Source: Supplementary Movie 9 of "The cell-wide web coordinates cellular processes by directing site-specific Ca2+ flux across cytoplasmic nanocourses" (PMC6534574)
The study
The authors image calcium in smooth muscle cells (myocytes) freshly isolated from rat pulmonary arteries, and apply drugs that act on calcium release from the sarcoplasmic reticulum, including in and around the nucleus, where the nuclear envelope folds inwards (invaginations).

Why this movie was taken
It follows the nuclear region of one myocyte during application of the vasoconstrictor Angiotensin II (30 µM in the matching figure). The cell is loaded with Fluo-4, a calcium indicator. The single panel is a 3D intensity map of a confocal section: the base is position (6.5 by 6.4 microns), and height and colour both show Fluo-4 intensity in arbitrary units (vertical axis 696.5 to 2511.3; dark blue low, through purple and red, to orange and yellow high). Height is not physical depth. Nucleoplasm fluorescence was set to zero for display. Individual peaks are not labelled. Imaging was at about 0.5 Hz (2 s per frame), but no clock is printed, and the movie's time step and the moment of drug addition are not given.

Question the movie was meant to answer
How does the calcium signal across the nuclear region behave over time when Angiotensin II is applied?

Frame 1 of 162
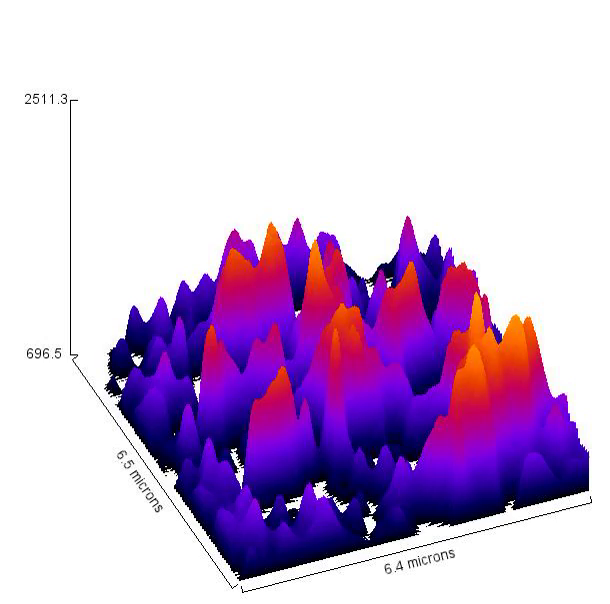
The nucleus of a pulmonary artery myocyte is wrapped in an envelope continuous with the sarcoplasmic reticulum (SR), and this envelope folds inward as invaginations that carry narrow strips of cytoplasm deep into the nucleus. The envelope lumen stores calcium, pumped in by SERCA and released through ryanodine or IP3 receptors, so an invagination could raise calcium in a very small space without flooding the whole cell. Angiotensin II acts on AT1 receptors, which generate IP3 in many cells, but in these myocytes its calcium signals are abolished by SR depletion or ryanodine receptor block and also blocked by a cADP-ribose antagonist [PMC7587525]. The experiment asks whether that signal also reaches the nuclear region, and whether it arrives as one uniform rise or as separate local events.

In this frame, Fluo-4 reports calcium that is already unevenly distributed: submicron to micron-wide hotspots, several reaching about half of the display range, stand among low-signal areas, with the strongest cluster, at about two-thirds, along one side of the region. Such separation suggests that release, buffering and reuptake keep calcium local, probably in or beside invaginations, although no membrane marker confirms this, and zeroing the nucleoplasm sharpens the gaps. Uneven dye could also contribute. With drug timing unknown, this is a starting state, not a proven resting one.

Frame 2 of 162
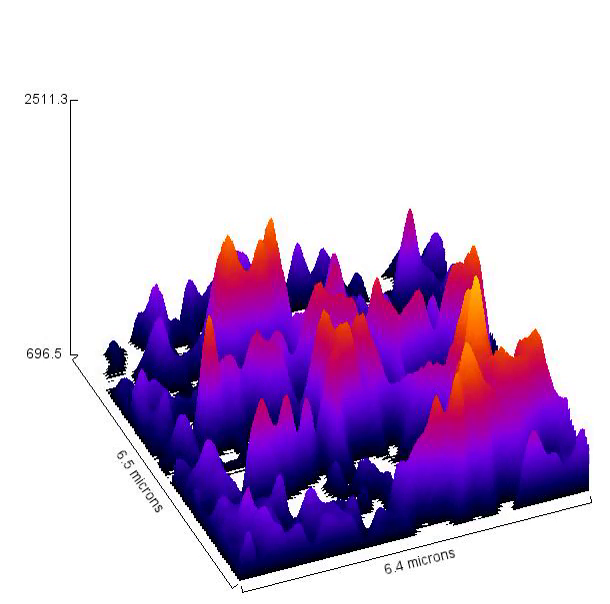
The nuclear region shows no shared calcium rise or fall over this step. Most of the larger hotspots stay in place, while their Fluo-4 signals change in different directions. One hotspot toward the near side loses its strong summit and becomes two weaker ones, a narrow neighbouring spike disappears, and part of the strong cluster along the edge dims. Meanwhile the signal beside that cluster, farther back, strengthens slightly.

The stable positions fit calcium held at fixed structures, probably cytoplasmic strips in or beside invaginations, but dye trapped there would also look fixed. The unequal changes could reflect local release and SERCA reuptake running independently at each site. They could equally be photon noise: local release events in other smooth muscle often end well within 2 s, so one pair of frames cannot separate the two. Nothing here yet marks an Angiotensin II response.

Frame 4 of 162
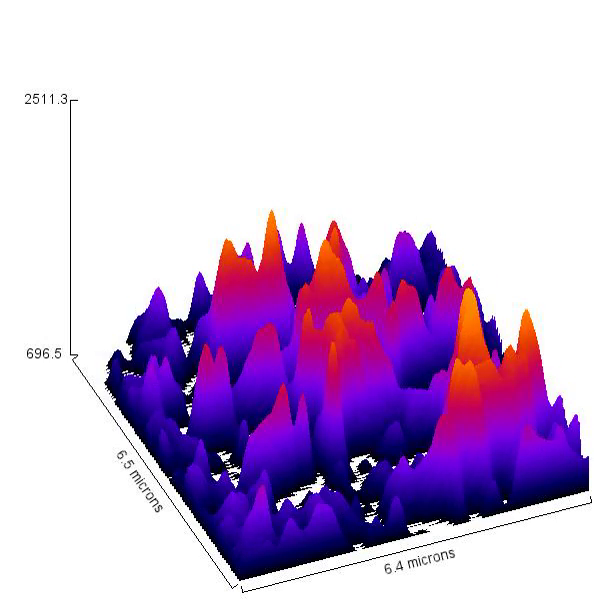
The nuclear region still shows no coordinated calcium response. The main Fluo-4 hotspots, at the edge, in the centre and toward the back, persist in the same places with low-signal gaps between them, which strengthens the case for fixed structures such as cytoplasmic strips in invaginations, though trapped dye remains possible.

Within those hotspots the signal keeps reshuffling. The edge cluster peaks briefly and falls back while its neighbour ends somewhat stronger, and a narrow spike appears beside the central cluster only at the end. Neither change spreads into adjacent hotspots, as a propagating release wave would be expected to do. Brief, independent channel openings could produce this flicker, but so could photon noise, since the narrowest spikes approach the optical resolution limit. This looks like continuing baseline variability, with no identifiable Angiotensin II effect yet.

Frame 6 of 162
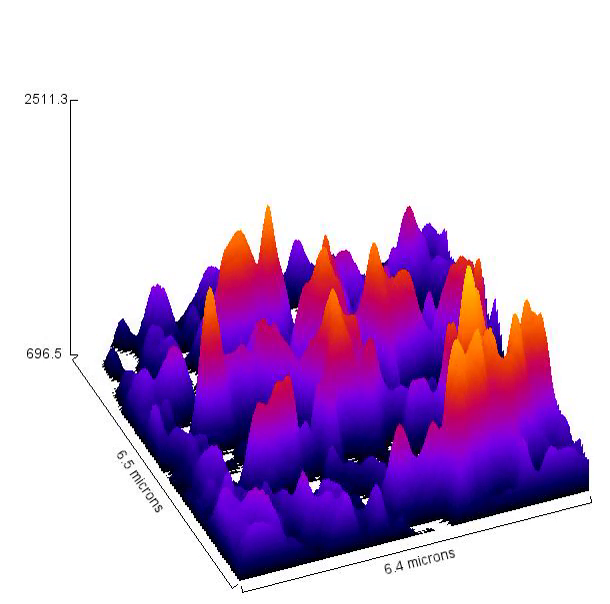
One site in the nuclear region shows a stronger calcium signal while the region as a whole still shows no shared response. A hotspot between the central cluster and the low-signal flank, previously a modest double peak, becomes a single summit and strengthens at both successive steps, roughly 4 s if each frame is one acquisition. Its nearest neighbours do not rise with it. Repeated SR release outpacing SERCA reuptake would look like this, but so would chance: three independent readings fall in rising order one time in six, so with many sites on view a two-step climb at one of them is expected from noise alone.

The spike beside the central cluster persists for a step and then merges into a broader peak, which is too short a run to separate a real opening from noise. The edge cluster is also somewhat stronger and broader, and some low-signal gaps have narrowed. These gains are small and unequal, so they cannot yet be attributed to Angiotensin II.

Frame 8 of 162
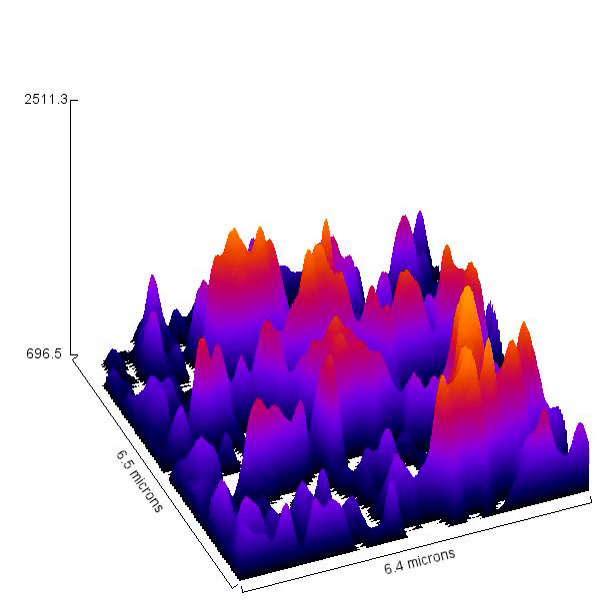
The calcium rise I suspected at one site near the low-signal flank has not lasted, and the nuclear region stays in its earlier pattern of separate, fluctuating hotspots. That hotspot loses much of its Fluo-4 signal in a single step, then returns to a modest double peak without its neighbours having followed it. A brief SR release ended by channel closure, diffusion and SERCA reuptake would behave this way, but so would noise or a small focus shift, so my case for sustained release there is now weaker.

The central cluster holds its strength for one step and then drops to a lower, broader peak. The edge cluster also gives back some of its earlier gain, and low-signal gaps reopen beside it. Because the sites peak and decline at different steps yet keep their places, calcium still looks locally confined, probably by invaginations. Nothing here shows a lasting or shared Angiotensin II response.

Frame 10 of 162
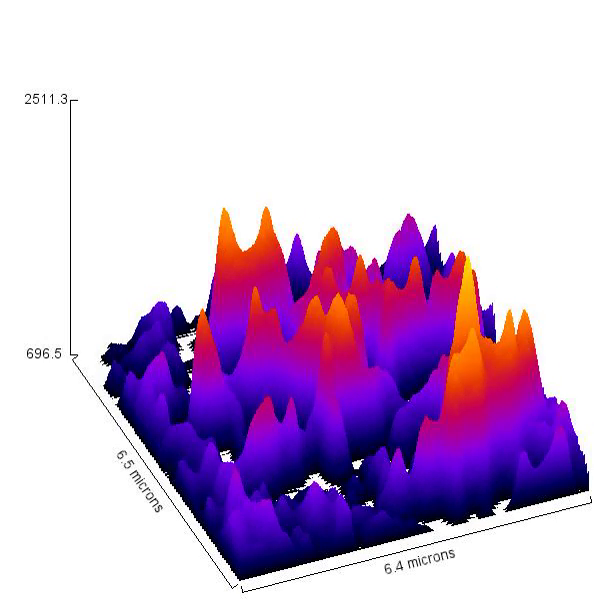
Calcium in the nuclear region rises at several hotspots over the same interval, the first hint of a response shared between sites. The central cluster gains Fluo-4 signal over two successive steps, as does a neighbour toward its back, and the dips between them partly fill in. The flank hotspot strengthens in the first step and then holds. The back hotspot dips before recovering to two sharper summits, and the edge cluster reaches its highest peak only in the second step.

Filling between central peaks suggests that released calcium is spreading between nearby sites, or that more sites are releasing it. Angiotensin II could recruit scattered clusters of ryanodine receptors this way, but the drug timing is unknown, and separate sites also flicker in resting myocytes of this type [PMC7587525]. The near-side double peak barely changes and a small far-flank spike disappears, so this is neither a uniform rise nor a clear wave. A focus shift could also lift several structures, and only persistence would establish a response.

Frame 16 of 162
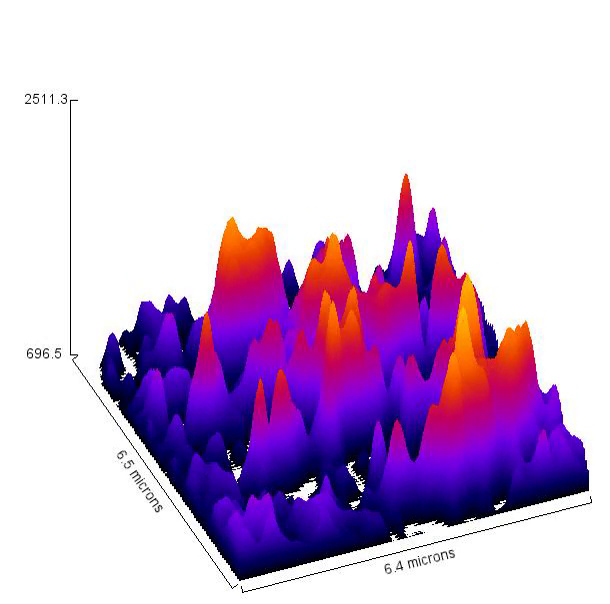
The calcium rise shared between hotspots does not last, and the nuclear region returns to independent activity at separate sites. The site between the flank and central hotspots loses its strong summit at the first step and recovers only briefly. The central cluster alternates between one summit and several, and the edge cluster ends slightly weaker. My hint of a shared response at frame 10 was therefore probably ordinary fluctuation.

Two sites do better. The near-side hotspot strengthens early and stays above its starting level, although its summits keep regrouping into one, two or three. The far-back hotspot also stays above its starting level, wavering before reaching its highest, narrow peak at the end. These sites lie apart and the hotspots between them do not rise together, which argues against a travelling wave. Repeated local SR release could sustain the near-side gain, but slow focus drift remains possible, and an Angiotensin II effect cannot yet be identified.

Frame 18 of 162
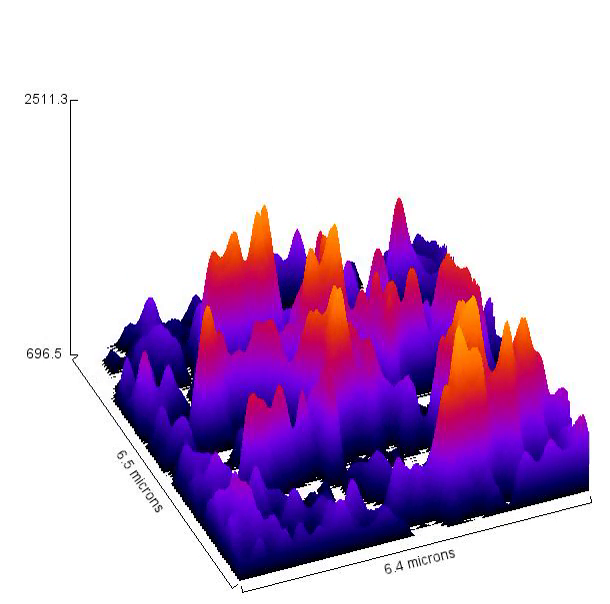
Calcium in the nuclear region continues to fluctuate site by site, and both gains I thought might be sustained weaken. The narrow far-back peak falls in one step and only partly recovers, while the near-side hotspot settles into lower, broader summits, so its apparent gain was probably variability rather than sustained release. A brief spike at the back hotspot subsides by the next step, and the edge cluster peaks then too before dropping back. The central cluster dips and regroups into one strong summit.

One change lasts for both steps: the low-signal dip between the flank and central hotspots fills in, while small peaks beside the edge cluster fade. Released calcium could be spreading along a connecting strip of cytoplasm, or a weak site there may be active; slight focus drift could produce the same opposing changes. The region as a whole does not brighten, so no Angiotensin II response is identifiable yet.

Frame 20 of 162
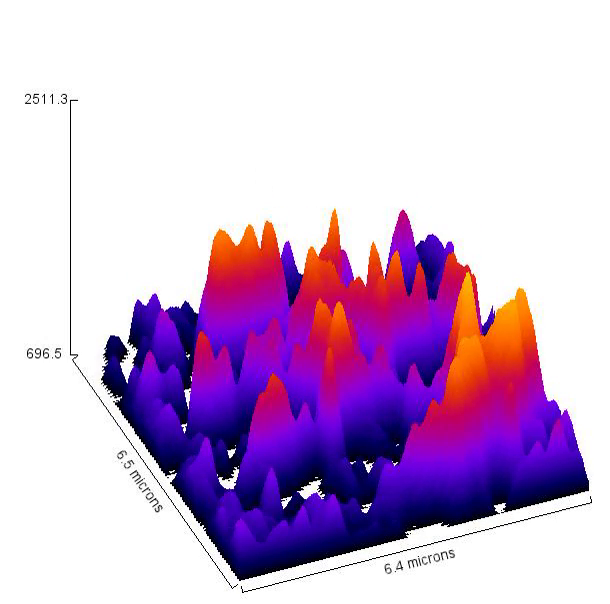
Calcium builds at the edge cluster across both steps while other sites lose it, so the nuclear region is still behaving as separate release sites. The neighbour behind the main edge hotspot first sharpens into a stronger spike, then broadens into a plateau that fills the gap between its two peaks. The Fluo-4 signal also spreads as a shoulder from the main hotspot toward the centre. Continued SR release, with calcium diffusing along a shared cytoplasmic strip or more channels opening nearby, would explain this order, though two steps cannot exclude a focus shift.

The dip between the flank and central hotspots reopens as the flank weakens, so the filling I noted at frame 18 was transient and gives little support for a lasting connection there. The near-side hotspot gathers into one stronger summit, and several small peaks toward the back strengthen, but the far-back peak rises and falls again. Without a shared rise or an ordered wave, an Angiotensin II response remains unproven.

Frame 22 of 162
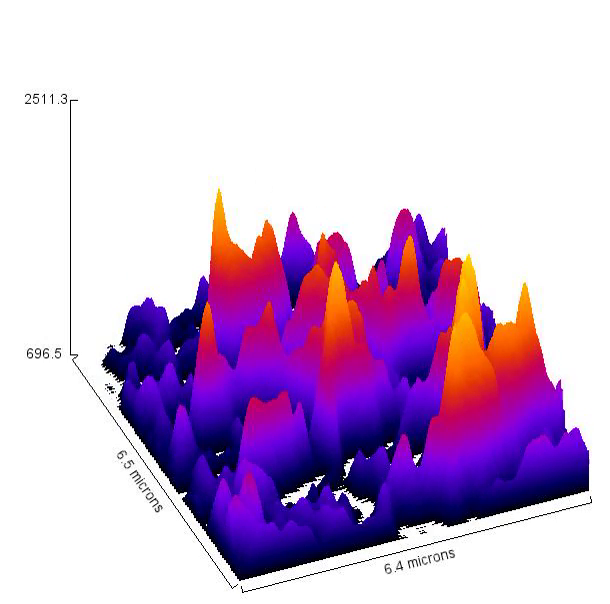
Calcium rises at several places in the nuclear region but falls at others, so the sites still look independently active. The narrow site just in front of the central cluster is steady for one step and then jumps to well above the summits behind it. An abrupt SR release in a small cytoplasmic space would look like this, but one frame cannot exclude noise. The flank hotspot and the site between it and the central cluster strengthen at the first step and largely hold, while the near-side hotspot declines into a lower, flat top.

At the edge cluster, the plateau I read as calcium spreading breaks up, leaving a narrow peak above a lower shelf. The shoulder toward the centre also recedes as the main hotspot sharpens, so that spread was brief or only apparent. The back hotspot's strongest summit shifts from one side to the other. With no shared direction or ordered wave, local fluctuation remains the best reading, and an Angiotensin II response is still unproven.

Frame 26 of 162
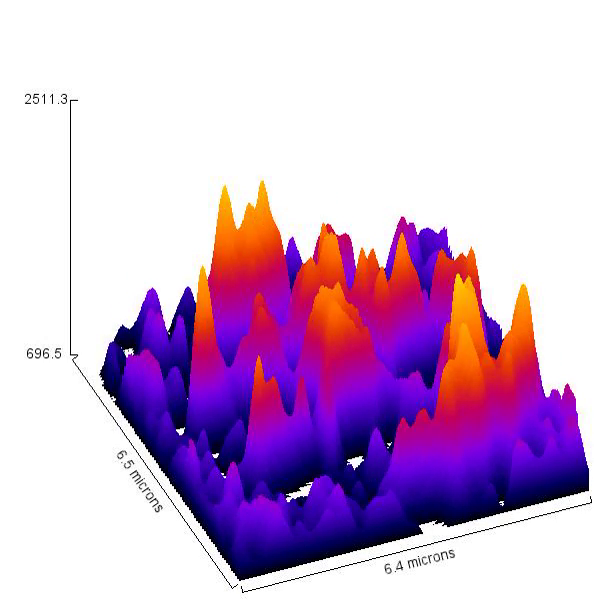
Calcium at most hotspots now averages slightly above its early level, so a slow shared gain may be starting beneath the flicker. Across the last four frames the edge, central and back hotspots, and the peak behind the centre, hold about 10 to 20% more Fluo-4 signal above the display minimum than in the first ten frames, while the low-signal near corner has not moved. Single sites still vary more than that. The flank hotspot first loses its summit, then builds at each of three steps into a narrow peak well above its start. The back hotspot weakens on one side before regaining two strong, closely joined summits, and the near-side hotspot replaces its flat top with a sharper peak.

The site in front of the central cluster keeps its strength for a step, then fluctuates and joins a lower, broader peak. The edge cluster falls and only partly recovers, though signal fills in on its inner side. A small rise in SR release over SERCA reuptake at many sites would lift the averages in this way, but slow focus drift could too. The pattern is neither uniform nor wave-like, and an Angiotensin II effect still needs persistence.

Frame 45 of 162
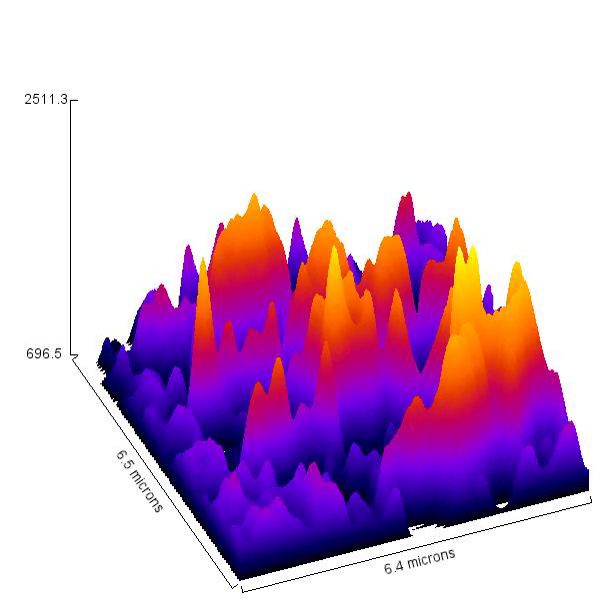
Calcium climbs gradually across the nuclear region through this interval, so the small shared gain at frame 26 has persisted and grown. Averaged over five frames at each end, the edge, central and back hotspots, and the peak behind the centre, each gain roughly 13 to 18% in Fluo-4 signal above the display minimum. The near-side site gains about a third, and a weak site beside the back hotspot, toward the far flank, gains about half. The low-signal near corner rises more slowly, and only in the last sampled frame do most gaps near the flank and near side close. SR release modestly exceeding SERCA reuptake at many sites would do this, with calcium then diffusing between strips, but focus drift or rising background fluorescence could as well.

Single frames hide this trend: the flank hotspot weakens and recovers only at the end, the near-side hotspot collapses and returns, and the back hotspot changes shape from frame to frame. The edge cluster's main summit mostly stays above its starting level, and the central cluster ends with a stronger, narrow summit. No site leads the others in an ordered sequence across the region. A diffuse Angiotensin II response is now possible, provided the rise continues.

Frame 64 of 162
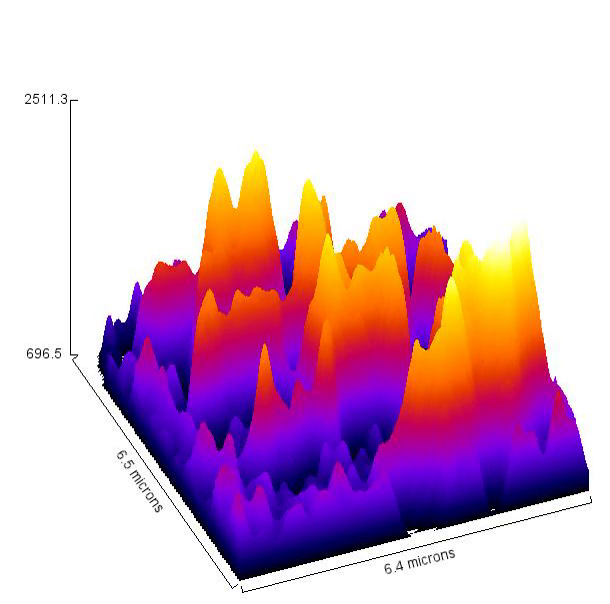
Calcium is now building at several established hotspots together, the strongest candidate so far for an Angiotensin II response. The edge cluster leads: its separate summits fluctuate at first, then strengthen and fuse over the later part of the interval into a broad ridge, the brightest Fluo-4 signal so far, its top so close to the display limit that any further rise there would be hidden. The central cluster and the peak behind it gain most among the strong sites, by about a quarter to a third, and the weak site beside the back hotspot gains more. The back hotspot holds two tall summits. By the end, the dips between the flank hotspot and its inner neighbour have filled too.

Gaps that closed at frame 45 reopened early, then mostly closed again as the hotspots grew. Slow recruitment of ryanodine receptor clusters, with release outpacing SERCA, would explain this. IP3 receptors could contribute, although in these myocytes they are reported not to trigger ryanodine receptors [PMC7587525]. The near-side and far-back sites gain less and low-signal valleys remain, so calcium is still locally confined, without a clear wave. Focus drift is less likely given the unequal gains, but cannot be excluded.

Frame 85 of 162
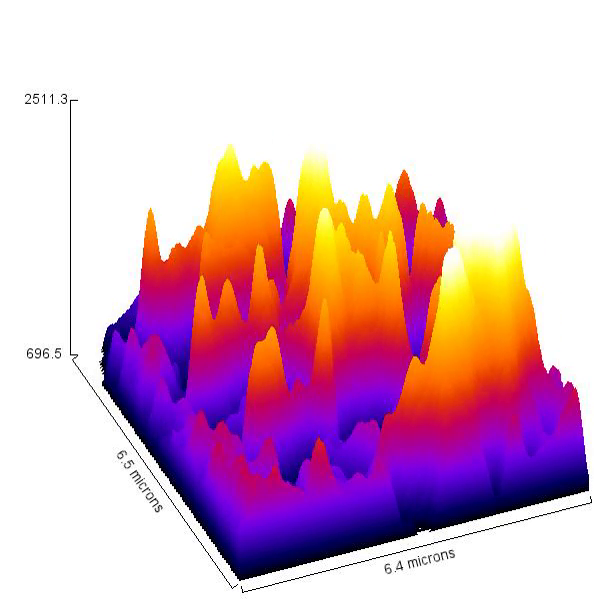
Calcium stays high at the strongest hotspots and now also rises between them, making this the first sustained, region-wide response in the movie. The edge cluster briefly splits into separate summits, then fuses again and holds near its brightest level, although its tops meet the display limit. The back hotspot stays tall and the peak behind the central cluster strengthens. The near-side site, which I had described as gaining less, collapses at first, then recovers into a broader, stronger peak. The flank hotspot flickers strongly but gains about a quarter on average.

Low-signal areas lift gradually, most clearly toward the near corner, and the raised floor is lasting longer than before. Continued SR release outpacing SERCA, with calcium spilling from its strips, would give this slow rise, and a very low-level spread from nuclear strips into nucleoplasm has been reported with Angiotensin II in these cells [PMC7587525]. Blur from a brightening cytoplasm above or below, or focus drift, could contribute.

The sites gain by different amounts, as expected if ryanodine receptor clusters are recruited unevenly, and no wave crosses the region.

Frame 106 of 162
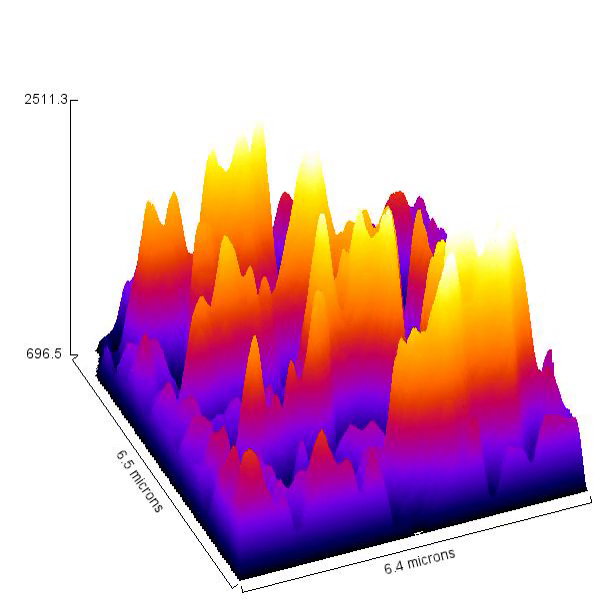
The nuclear region now holds its raised calcium as a plateau, with further recruitment at a few sites rather than another overall rise. The edge cluster stays near its brightest level for the whole interval, its summits splitting only briefly, though they reach the display limit and could hide further change. The back hotspot gradually gains a little Fluo-4 signal, ending with several joined summits, and the site beside it toward the far flank broadens into two strong peaks. In the central cluster, a second summit strengthens next to the main peak and the dip between them partly fills.

A plateau lasting about 40 s, if each frame is one acquisition, implies that continuing release, probably through ryanodine receptors given their role in Angiotensin II signals here [PMC7587525], is balanced by SERCA reuptake and diffusion, perhaps with calcium entry keeping the SR filled. The near-side hotspot keeps switching between one and two summits and ends narrower, which could be intermittent release or noise.

The raised floor fluctuates without climbing further. Deep valleys persist and no wave crosses the region, so an Angiotensin II response, if this is one, remains strongest at separate sites.

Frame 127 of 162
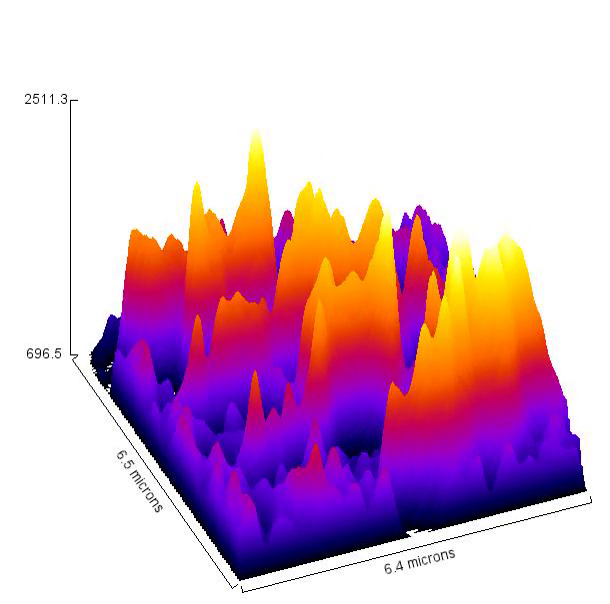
Calcium is now retreating from much of the nuclear region while the edge cluster stays high, so the shared plateau is breaking up unevenly. The back hotspot loses about 15% of its Fluo-4 signal above the display minimum, shrinking first to a broad, lower mass, then regaining one narrow spike late on. The flank hotspot ends with a low, flat top, and its inner neighbour and the central cluster also settle lower. The site beside the back hotspot, toward the far flank, falls only slightly, and the peak behind the central cluster holds. In front of the centre a deep low-signal valley opens, and small peaks at the near corner shrink, so the raised floor is receding too.

SERCA reuptake probably outpaces release at the weakening sites, through a fading agonist signal, channel inactivation or local SR depletion. The edge cluster splits briefly and refuses near its former brightness, so release probably continues there. Uniform dye bleaching fits this contrast poorly; focus drift remains possible. The balance I proposed at frame 106 was not lasting across sites.

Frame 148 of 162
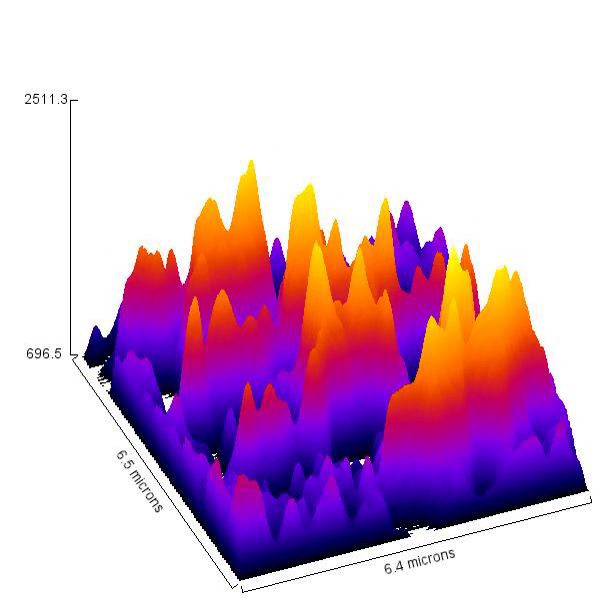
The calcium decline now reaches the edge cluster, the last site to hold the plateau. Its brightest area shrinks gradually through the interval while its summits split and regroup, and in the final frame its Fluo-4 signal dips further, with a deep gap between its peaks. Low-signal areas fall too: from about the middle, several gaps drop to the bottom of the display range, and at the near corner more than half of the earlier gain has gone. SERCA reuptake probably now outpaces release here as well, as the agonist signal fades, channels inactivate or the SR empties.

The decline is not uniform. The flank hotspot replaces its flat top with two sharper peaks, the back hotspot regains a second summit beside its spike, and the peak behind the central cluster surges before subsiding. Such brief gains are within the usual frame-to-frame flicker, so bleaching or focus drift could still account for part of the slow loss. The hotspots keep nearly the same places as they fade, which still fits calcium confined to fixed strips, probably invaginations, with no wave crossing between them.

